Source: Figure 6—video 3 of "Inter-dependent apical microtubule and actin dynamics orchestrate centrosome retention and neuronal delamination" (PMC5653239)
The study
The authors film cells in living transverse slices of chick embryo spinal cord, and use drugs and gene constructs to test what microtubules, actin and the centrosome do when newborn neurons detach from the ventricular (apical) surface.

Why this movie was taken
It is the DMSO vehicle control for slices treated with taxol, a drug that stabilises microtubules. DMSO was in the medium during imaging. The neural tube was electroporated with EMTB-GFP (green, binds microtubules), pCIG-Neurog2 (drives neuronal differentiation; its GFP marks the nucleus, also green) and mKate2-GPI (red, cell membrane). Cells in position to detach were chosen for analysis. Single panel with a printed clock, 0 to 250 min; images every 10 min, so some file frames are probably repeats. Each image is a deconvolved maximum projection, usually of 33–34 planes 1.5 µm apart (wide-field). No scale bar is visible in the frames seen, and which side is apical is not labelled there.

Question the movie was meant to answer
Without taxol, how do the microtubule signal near the apical end of the cell and the shape and position of its process behave over time?

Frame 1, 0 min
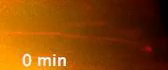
A newborn neuron in the chick spinal cord is, at this first time point, still stretched across the neuroepithelium on a long, hair-thin process. The process runs unbroken from the bright, crowded tissue to a small swelling rich in mKate2-GPI membrane label, close to the dark edge. That swelling is probably the apical endfoot at the ventricular surface, and the dark area the lumen, although the orientation is not marked. The soma and nucleus are not resolved and probably lie within or beyond the haze of labelled tissue.

In this epithelium, cells are held at the ventricle by N-cadherin junctions backed by an actin-myosin cable, with the centrosome at the base of a primary cilium. Neurog2 pushes cells toward neuronal fate. Earlier work showed that such cells constrict the apical process and shed its tip, freeing the centrosome, before the process withdraws toward the soma. Microtubules presumably support the process and must reorganise for this to happen, which is what taxol tests; this DMSO slice gives the normal course.

The membrane label dominates at the tip, and I cannot pick out a separate EMTB-GFP accumulation against the haze. No constriction or break is evident yet, so the cell appears attached and poised before detachment.

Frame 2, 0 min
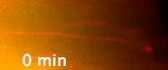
The newborn neuron has not changed: the clock still reads 0 min, so this is the same time point shown again and no biological time has passed. The process still runs unbroken from the crowded tissue to the swelling rich in mKate2-GPI that is probably the apical endfoot, with no constriction or break along it. The small step partway along the process is identical in both frames and coincides with image-compression blocks, so it should not be read as a kink or an early abscission site. The cell's starting state therefore stands as described, a neuron apparently still attached at its tip, and whether its microtubules or process are reorganising can only be judged once the clock advances.

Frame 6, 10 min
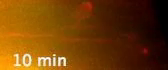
The newborn neuron still has its membrane-rich tip in place near the tissue margin, but its connection to that tip has become harder to follow. The swelling, probably the apical endfoot, is more compact and has barely moved, so the tip has not visibly withdrawn. The process, labelled with mKate2-GPI, is fainter along its length, and its last stretch before the swelling, which was continuous at 0 min, can no longer be traced. The process may be thinning there ahead of abscission, as less membrane per unit length would dim the label. However, it may simply have dropped below the haze or been broken up by compression, so this is not yet evidence of a cut.

A second, rounded membrane-rich body with a faint strand now stands out nearby, where only a weak smear lay before. It probably belongs to another labelled cell. EMTB-GFP still shows no distinct apical accumulation, so microtubule behaviour at the tip remains unresolved.

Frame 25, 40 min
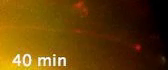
The newborn neuron still has a membrane-rich tip in line with its process. Over these 30 minutes the tip gathers into a rounder, brighter spot of mKate2-GPI, passing through an elongated shape at 20 min. Membrane may be collecting there as the ending compacts, though a change in focus could contribute. The tip shifts toward the tissue, mostly by 20 min, but the neighbouring membrane-rich body and the dark margin shift the same way at least as far. The slice is therefore drifting or reshaping as a whole, and the tip has not withdrawn from the margin.

The process becomes more slanted and can again be followed almost to the tip, with only a short faint stretch left, which weakens the earlier suggestion of a cut. By 40 min it carries a small bright swelling, perhaps membrane bunching or transported cargo.

A pale, greenish spot grows clearer at the margin, separate from this tip. It could be EMTB-GFP in another cell or debris. No microtubule accumulation is resolved at this neuron's own tip.

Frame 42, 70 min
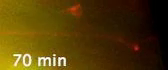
The newborn neuron keeps its tip connected to the rest of the cell, and the process just behind it is filling out rather than thinning. At 50 min this last stretch is barely traceable. It reappears at 60 min, and by 70 min mKate2-GPI marks a thicker wedge running into the compact tip. This further weakens the 10 min suggestion of a cut. Membrane may be moving into the distal process, though better focus could contribute.

The small swelling on the shaft is gone by 50 min, so it was transient, and its direction of travel cannot be traced. The shaft now runs straight and bends only near the tip. The tip itself moves very little, so there is no clear withdrawal.

A faint strand lies between the tip and the dark margin. It could be a remaining apical link or another cell's process, so the tip may not be the true apical end. The neighbouring body draws into a wedge pointing toward the crowded tissue. The pale marginal spot fades, arguing against a stable microtubule focus, and no distinct EMTB-GFP accumulation is resolved at this neuron's tip.

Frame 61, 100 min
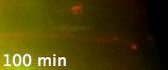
The newborn neuron still holds its tip near the margin on a continuous process, so by 100 min it has not clearly withdrawn. mKate2-GPI traces a smooth arc into the tip at 80 and 90 min. By 100 min the shaft sags, carries a small swelling and turns sharply into the tip, suggesting slack or redistributed membrane rather than a taut, retracting process.

The faint strand beyond the tip deserves attention. At 80 min it seems to link the tip to a tiny spot at the margin, but by 90 min it is barely traceable, and at 100 min the spot stands alone. This could be an apical link thinning or breaking and leaving a remnant, but the signal is too weak to exclude another cell's process or fading focus.

A pale GFP-bearing streak appears beside the mid-shaft at 90 min and is more diffuse at 100 min. It may be microtubules in a neighbouring process. The tip's paleness only fluctuates, so no sustained EMTB-GFP accumulation is shown there. The neighbouring body loses its taper and rounds up.

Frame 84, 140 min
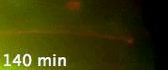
The newborn neuron remodels its distal process while keeping it connected to the tip, and it ends the interval straighter. At 110 min a second, GFP-bearing strand arches beside the shaft and converges toward it before the tip. By 120 min mKate2-GPI forms a broad, ragged patch just behind the tip, which becomes a thick wedge at 130 min, with only a faint stretch before the tip. At 140 min it has thinned into a smooth, continuous shaft. Membrane may have gathered and then spread, or a loop of slack process may have been taken up.

The pale GFP-bearing streak does not advance steadily. At 110 min its signal is spread along the arching strand, mostly beside the mid-shaft and farther from the tip than before. The brightest part then lies much nearer the tip at 120 min and nearer still at 130 min, and is barely visible at 140 min. EMTB-bound microtubules may be shifting distally in the later part, but the streak could belong to an overlapping cell, and no focus persists at the tip.

The tip sits slightly farther back, but the neighbouring body and tissue margin shift similarly, so drift explains most of this. The isolated marginal spot fades after 120 min without visibly reconnecting, so a shed apical remnant remains possible but unproven.

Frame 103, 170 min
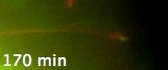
The newborn neuron now gathers microtubule signal just behind its tip, the first clear EMTB-GFP accumulation here. Pale flecks appear in the distal process at 150 min and condense by 160 min into one bright focus that persists, slightly dimmer and greener, at 170 min. Microtubules are probably bundling or being drawn together there, perhaps around the centrosome, which this movie does not label. The streak that neared the tip until 130 min may have been a forerunner.

mKate2-GPI membrane collects alongside: the distal process thickens at 150 min and becomes a blunt swelling behind the focus by 170 min, while the stretch leading into it grows faint. Beyond the focus, the former rounded tip shrinks to a small, dim point. This fits the ending narrowing before shedding its tip, with the focus at the neck, but no gap is resolved.

The tip lies only slightly farther back and the neighbouring body also shifts, so withdrawal has not clearly begun.

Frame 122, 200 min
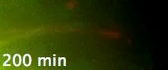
The newborn neuron now appears to be separating from its tip: a narrow dark gap is first discernible at 190 min and is clear by 200 min. At 180 min the EMTB-GFP focus, dimmer than before, caps the membrane-rich swelling, with the small distal point just beyond it. By 190 min only a trace of the focus is left at most, and the hooked end of the swelling occupies the place where it sat. The focus was therefore probably on the cell's side of the cut, as it is in two other taxol-free cells filmed for this study. Its microtubules may have dispersed or moved out of focus; whether a centrosome stays with the cell cannot be told.

The swelling, rich in mKate2-GPI, tapers, hooks toward the distal point at 190 min, then straightens into a blunt bar that ends slightly farther back. The distal point stays near the margin, and neither the margin nor the neighbouring body moves back toward the tissue, so drift does not explain the gap. This fits abscission leaving an apical remnant, followed by early recoil, although a very thin link could remain unresolved.

The shaft behind the bar grows patchy. Nearer the crowded tissue, a GFP-rich strand splays away from its former path by 200 min; this could be the process bending or an overlapping cell.

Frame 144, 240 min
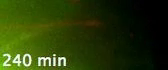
The newborn neuron is now withdrawing from the margin, leaving a small membrane-labelled point behind. This strengthens the earlier reading of abscission, and makes the isolated spot seen around 100 min a less likely marker of the cut. The retreat is uneven: the blunt end makes its largest single step by 210 min, barely moves by 220, then retreats again in somewhat smaller steps at 230 and 240 min, roughly tripling its distance from the distal point since 200 min. The faint distal point stays near the margin and even shifts slightly outward with the neighbouring body, so tissue drift cannot explain the widening gap. No link is visible across it, though an extremely thin one could escape detection.

The process forms a smooth, continuous line by 220 min and stays fairly straight. Tension along it, perhaps from actomyosin, could do this, but nothing here reports force. The mKate2-GPI-rich end dims after 210 min, as membrane spreads or the label bleaches. No EMTB-GFP focus reappears there. The splayed GFP-rich strand fades after 210 min, and a diffuse patch near the crowded tissue at 240 min cannot be assigned to this cell.

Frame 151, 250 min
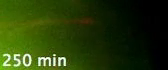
The newborn neuron ends the movie with its process still continuous but drawn back from the margin, and its blunt, mKate2-GPI-rich end has become more compact without dimming further. The end retreats again over these 10 min. The dark margin also moves inward and the whole process shifts sideways, but the margin's shift is only about a third of the end's, so most of this step is probably further withdrawal.

The distal point is no longer visible. It disappears within one 10-minute step while the process end keeps its brightness, so bleaching alone is an unlikely reason. The apical remnant may have been shed into the lumen or broken down, or it may have left focus. The neighbouring body gives little help, as it has almost left the field.

The diffuse GFP-rich patch near the crowded tissue disappears, and a faint pale patch now overlies the shaft; neither can be assigned to this neuron's microtubules. No EMTB-GFP focus returns at the end. Without taxol, then, this neuron apparently gathers microtubule signal near its tip briefly, loses it as a gap opens, and then withdraws.

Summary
A newborn neuron leaves the neuroepithelium by giving up its attachment at the probable ventricular surface and withdrawing its process. In earlier work on this tissue, actin-myosin constriction lets the neuron leave its apical tip behind, while apical microtubules, actin and junctions are rearranged [PMC7892903]. Here the neuron holds a compact, mKate2-GPI-rich tip near the margin from 0 to about 140 min. Its process stays active, with a swelling at 40 min, sagging at 100 min and membrane gathering behind the tip around 120–130 min. At 150–170 min EMTB-GFP condenses just behind the tip while membrane swells alongside and the tip shrinks. The focus dims at 180 min and is all but gone by 190 min, when a narrow dark gap is first discernible between the process and a small distal point, probably a shed remnant. The gap is clear by 200 min. The process then withdraws unevenly, with its largest step by 210 min, a near stall by 220 min and steady retreat from then to 250 min. About a third of the last step is tissue drift, and a very thin link across the gap cannot be excluded.

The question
The movie answers this partly. Process shape and position are the clearer part: the process stays extended with little net withdrawal until about 170 min (compare 0, 40 and 100 min, allowing for drift of the whole slice), a gap is present from 190–200 min, and the end is well drawn back by 240–250 min. Microtubule behaviour is less certain. EMTB-GFP shows no sustained apical accumulation early, forms a focus at 150–170 min, dims at 180 min and is at most a trace by 190 min. This suggests brief gathering around detachment, but haze, overlapping cells and focus limit it. Two other taxol-free cells from the study also carry an EMTB-GFP focus at the end of the process, but keep it for much longer, so how long it lasts varies between cells. The apical side is unlabelled, and one control cell cannot show what taxol changes.

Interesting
First, membrane repeatedly bunches in the distal process and forms a blunt swelling before the gap opens. The process may be storing membrane or relaxing tension before it is cut. I am moderately sure of the thickening but not of its cause. Higher-resolution membrane imaging, with laser cuts to measure recoil at different stages, would test this.

Second, the microtubule focus caps the end of the part the cell keeps, and it fades in the same 10-minute step in which the gap is first discernible. Local microtubule loss may permit the cut, constriction may squeeze microtubules together and then away, or the focus may simply leave the focal range. In another untreated cell the focus stays on the retained end after the gap opens and fades only during withdrawal, which argues that its loss is not needed for the cut. My confidence is low, from so few cells. Imaging EMTB with centrosome and myosin markers at one-minute intervals would give the order, and local depolymerisation would test cause.

Third, the distal point stays near the margin while the process retreats, and is lost from view at 250 min. It may remain anchored by junctions, then be shed or broken down. I am moderately sure it stays until 240 min. Its fate is unknown: the loss is too abrupt for bleaching alone, but a focus shift could hide it. N-cadherin labelling and a thicker image stack would follow it.

